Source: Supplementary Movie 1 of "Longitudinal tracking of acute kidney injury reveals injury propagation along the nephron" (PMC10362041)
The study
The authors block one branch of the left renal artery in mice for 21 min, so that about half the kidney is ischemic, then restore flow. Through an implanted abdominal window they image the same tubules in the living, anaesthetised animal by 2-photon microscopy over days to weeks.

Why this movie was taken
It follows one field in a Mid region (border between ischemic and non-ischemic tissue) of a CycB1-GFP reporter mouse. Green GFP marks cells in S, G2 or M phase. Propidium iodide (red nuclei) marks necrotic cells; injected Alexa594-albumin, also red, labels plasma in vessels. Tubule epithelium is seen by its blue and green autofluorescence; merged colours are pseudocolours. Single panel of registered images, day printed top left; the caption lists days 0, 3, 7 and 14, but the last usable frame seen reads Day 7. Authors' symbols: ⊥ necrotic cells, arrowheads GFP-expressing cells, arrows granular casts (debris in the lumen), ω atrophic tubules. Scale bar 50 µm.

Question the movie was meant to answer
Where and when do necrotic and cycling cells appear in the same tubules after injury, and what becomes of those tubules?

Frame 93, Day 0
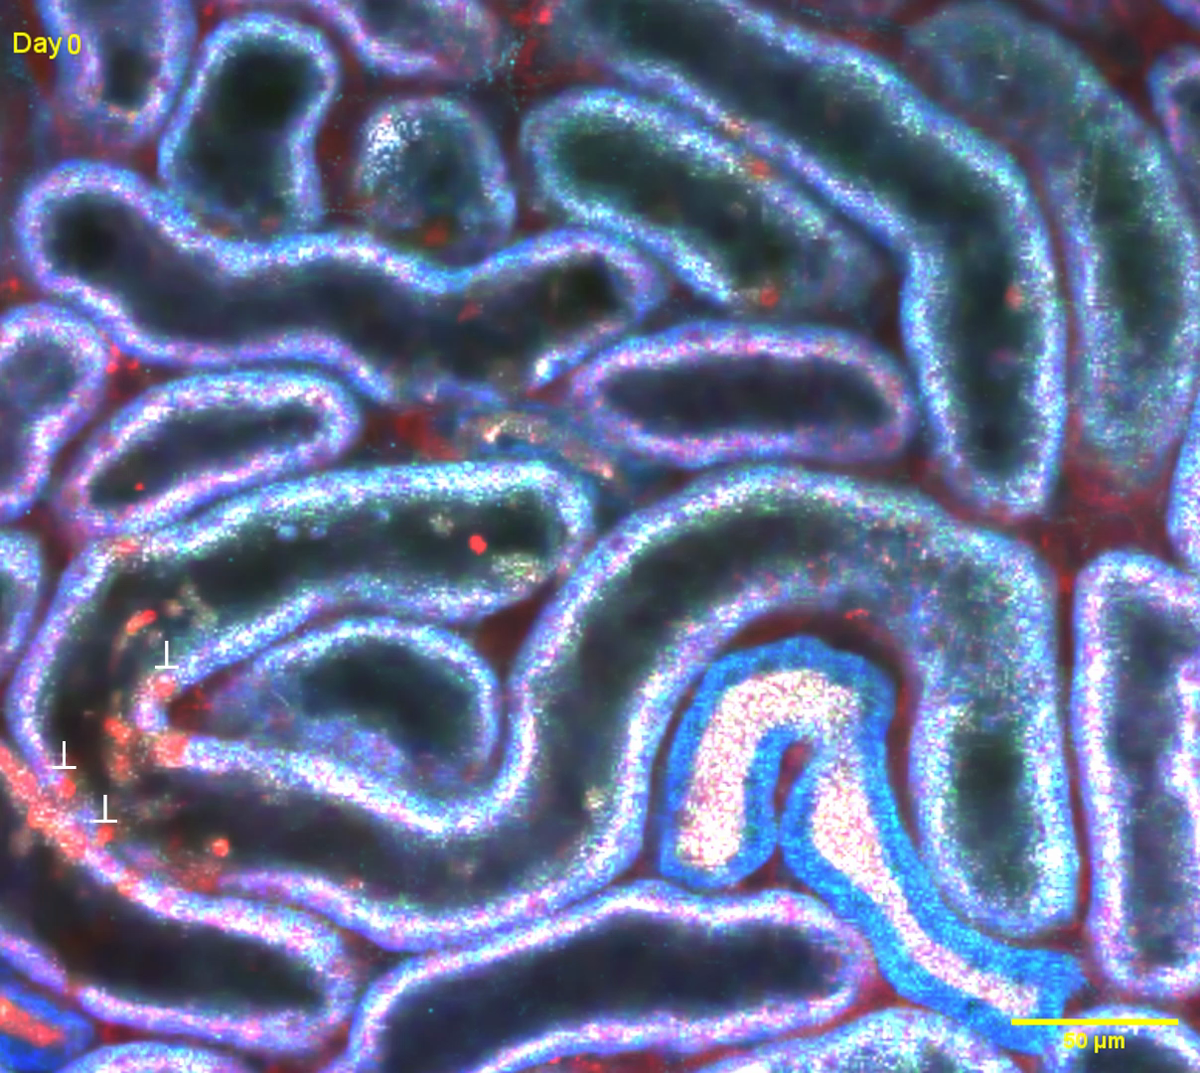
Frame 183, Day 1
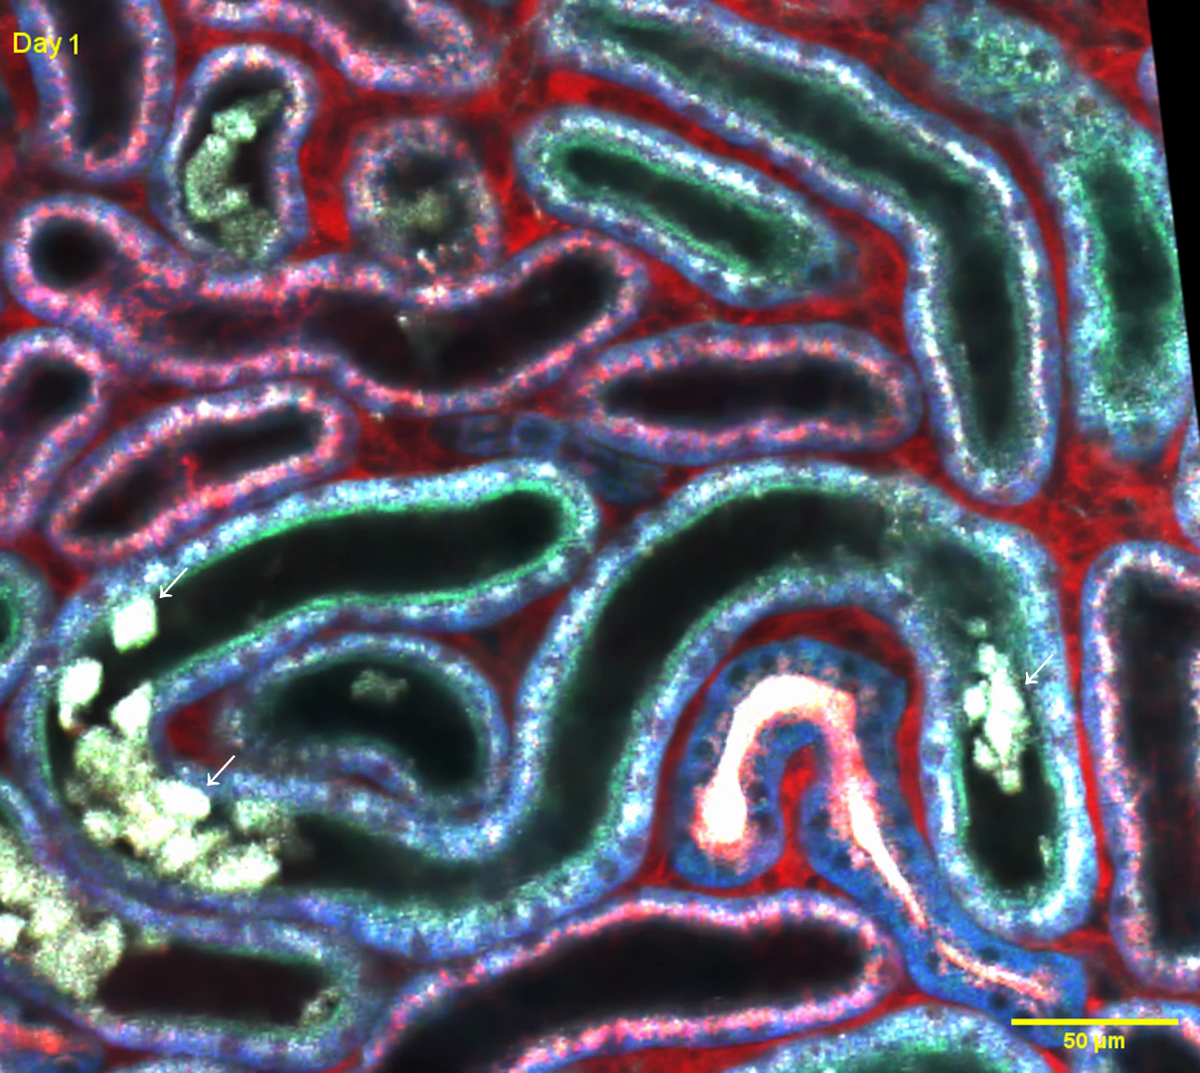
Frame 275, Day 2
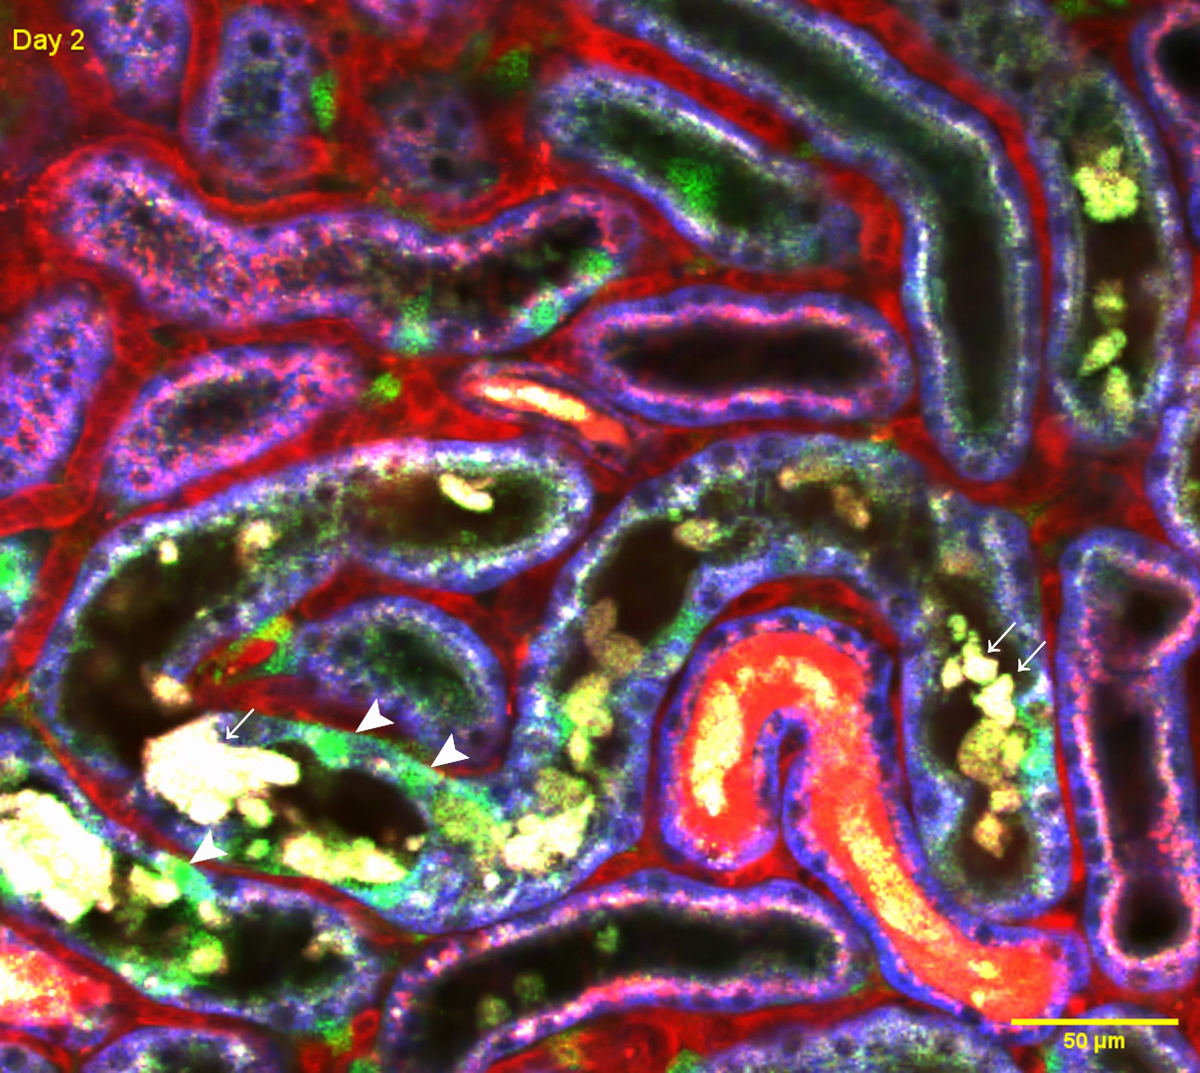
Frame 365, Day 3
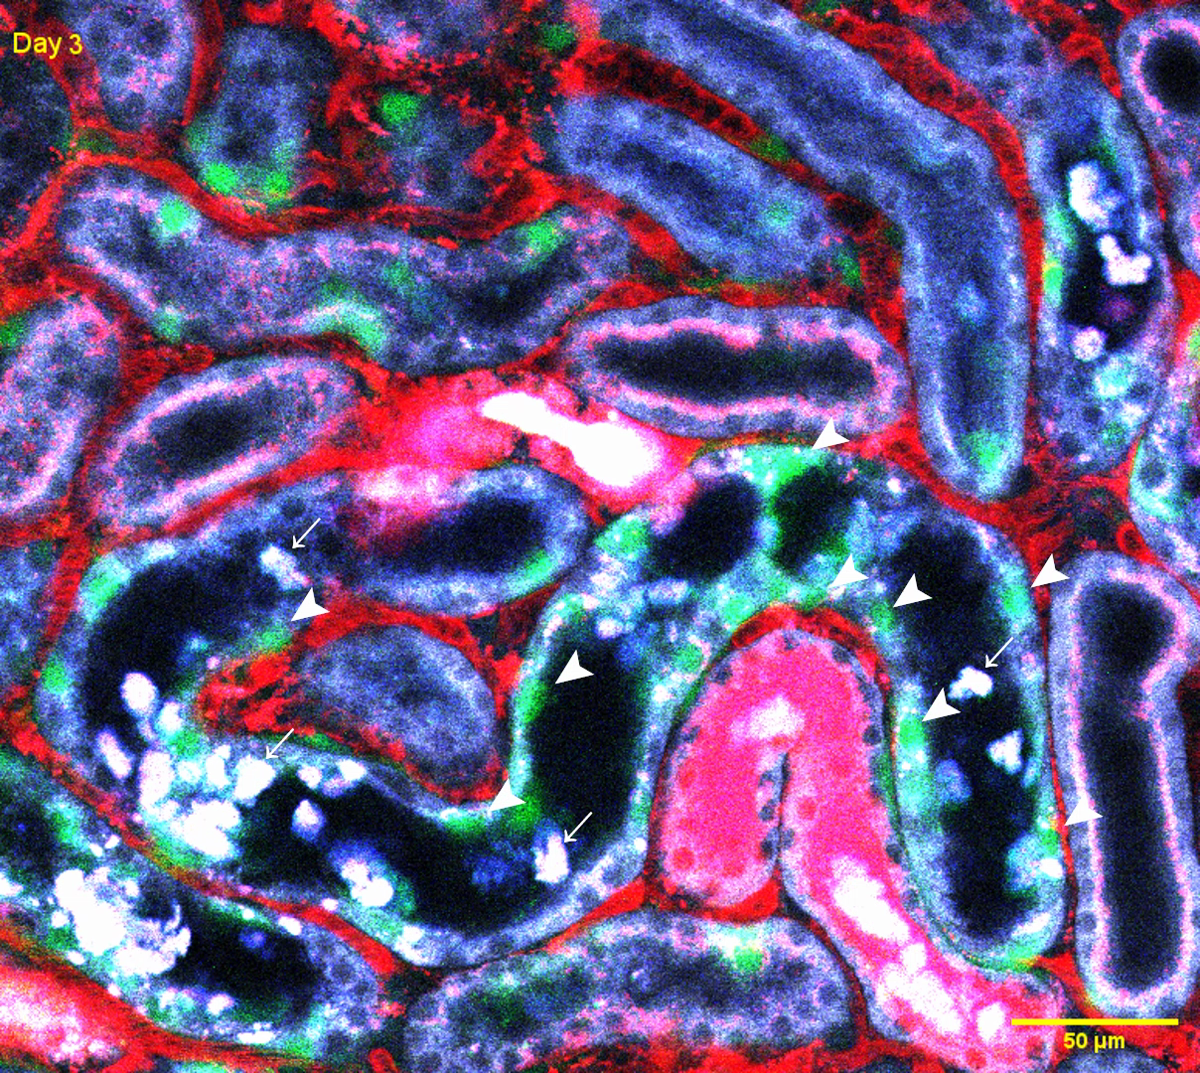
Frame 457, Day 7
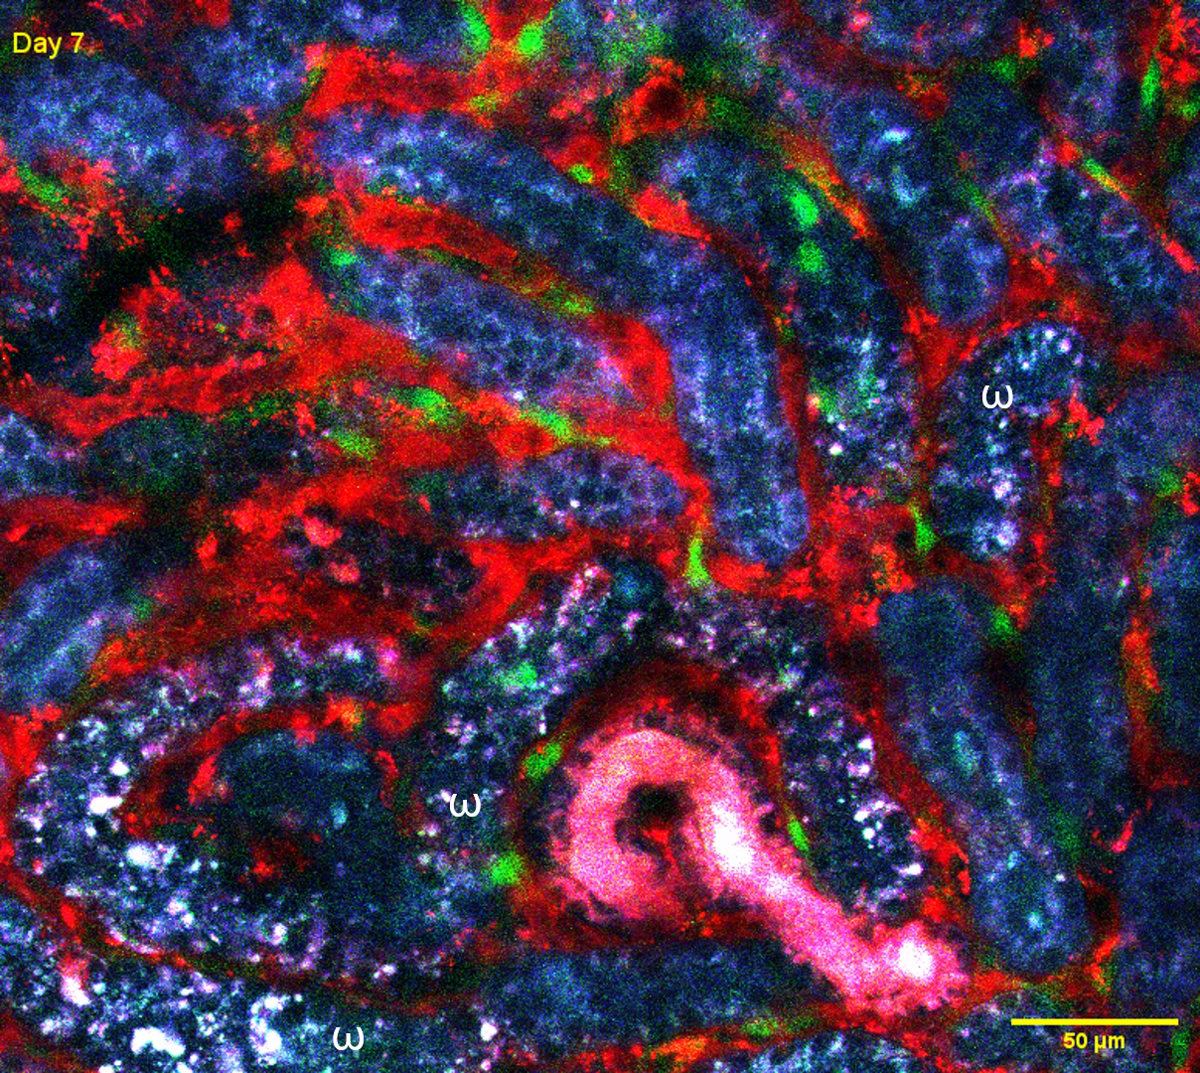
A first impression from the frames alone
Debris appears on both sides of the necrotic bend, which one-way flow from the bend cannot explain. Labelled bodies lie in both limbs on Day 0. On Day 1 casts are concentrated at the bend, and most of the upper limb and the crest are clear. On Day 2 casts occupy the upper limb, the lower limb and the crest. If the limbs join at the bend, as they appear to, debris from the bend alone can wash toward only one of them. One limb must therefore have received debris from further upstream, shed its own cells after Day 0, or experienced stasis or reverse flow. Shedding after Day 0 would mean delayed, unmarked cell loss and could help explain why focal necrosis is followed by atrophy of most of the loop.

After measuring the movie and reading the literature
Kidney debris lies both sides of dead patch
In one kidney tubule loop followed for three days after a brief loss of blood flow, debris was heavy on one side of a patch of dead cells and light on the other; one-way flow with some debris from earlier in the tubule would explain this, but the direction of flow in this loop was not measured.

The test that would settle this, flow direction in this loop, cannot be run on the file. My substitute, wall colour, failed its control: loop and reference tubules overlap. At face value it makes the upper limb the most S2-like on Day 1, weakly against the direction I favour. Everything below concerns 1 of 1 loop in one animal, seen as one still per day.

The loop appears continuous in plane from an upper limb through a necrotic bend into a lower limb, a crest and a right limb. On Day 0 one strong propidium iodide body and pale clumps lie in the upper limb, while red material on the lower side stays near the bend. On Day 1 casts fill 58% of the bend lumen and almost none of the upper limb or crest, yet a separate cast sits in the right limb. On Day 2 the lower limb is 46% filled and the upper 16%; tighter outlines give 49% and 9%. So debris is on both sides, clearly on one of three days, and lopsided. A ~9.5 µm shift and manual registration mean some Day 2 bodies may be newly exposed.

The first reader is right that a bend-only source with one-way flow cannot supply both limbs. The options are not equal, though. A source further upstream needs nothing unusual, and one PI-red body was already in the upper limb on Day 0. Two other profiles in the field gain casts without necrosis marks, one of them with faint red spots at its edge on Day 0. I put one-way flow with an upstream source at about 60%; direction and source are inferred.

The paper already gives that mechanism. It shows this field in Fig. 4b, says casts flowed downstream, citing this movie, finds more necrosis in S1 than S2, and sees casts in remote S2 after S1-only laser injury. It mentions obstruction and backflow. A later paper with the same model repeats the upstream reading. All seven main figures were viewed; only the detail of this bend goes unremarked.

Against my reading: the wall colour result, the isolated Day 1 cast beyond an empty crest, and Day 1 bodies on the upper side of the bend. Reverse direction, local out-of-plane or delayed shedding, backflow and plane change all remain possible. Neither other movie samples Days 1–2. The proposed link from delayed shedding to atrophy is untested here; the paper relates atrophy probability to cast area.

Verdict: partly confirmed, ordinary explanation most likely, low interest.

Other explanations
1. Opposite flow direction (right limb → crest → lower → bend → upper), about 15%. For: wall colour makes the upper limb most S2-like on Day 1 (control failed); the right limb already holds a cast on Day 1; the dense side would be upstream of a plug. Against: the authors describe casts flowing downstream along the nephron in this movie, with cast and GFP spread toward the crest and right limb.

2. Local shedding in the upper limb, from PI-positive cells outside the plane or later unmarked death, about 12%. For: single section; Day 0 body and granular clumps at the limb's end. Against: upper lumen essentially clear on Day 1 (0.3% at >100). No caspase probe, so untested.

3. Stasis or backflow at the bend, about 8%. For: a large cast fills the bend on Days 1–2 and the paper cites obstruction and backflow in AKI. Against: no motion evidence; Day 2 density is on the side the best explanation calls downstream.

4. Plane or registration change as the sole cause, about 5%. For: manual landmark registration, ~9.5 µm shift, pinching. Against: size of the lower-side increase. Likely contributor.

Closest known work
Nearest: PMC10362041 (source, opened). Same field and casts; downstream transport, upstream supply of non-necrotic segments, and obstruction/backflow all stated. What is left: only the unremarked detail that a few bodies lie on the sparse side of this one bend.

PMC12542942 (opened by passages): same partial IRI model; casts in initially non-necrotic tubules attributed to upstream necrosis. No two-sided claim in the passages read.

PMC12996993 (opened by passages): albumin-keratin casts obstruct tubules and vessels after ischemia; fixed tissue, no direction of tubular transport in the passages read.

PMC8050301 (abstract opening only, checks, not opened): actin changes at IRI onset.

Searches on stagnant or retrograde debris transport returned nothing closer.

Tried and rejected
Wall green/blue ratio as a direction marker: failed its control, and its face value is weakly against my reading. Day 0 bright-area fraction: measured wall, replaced by red excess. Whole-field bright objects: mostly wall, used only for positions confirmed by eye. Red excess on Day 2 as necrosis: triggered by casts and lumen tint. Matching single bodies between days: not attempted, since day-long gaps and a plane shift make identity unrecoverable. Movies 2 and 3 as replicates: lack Days 1–2.

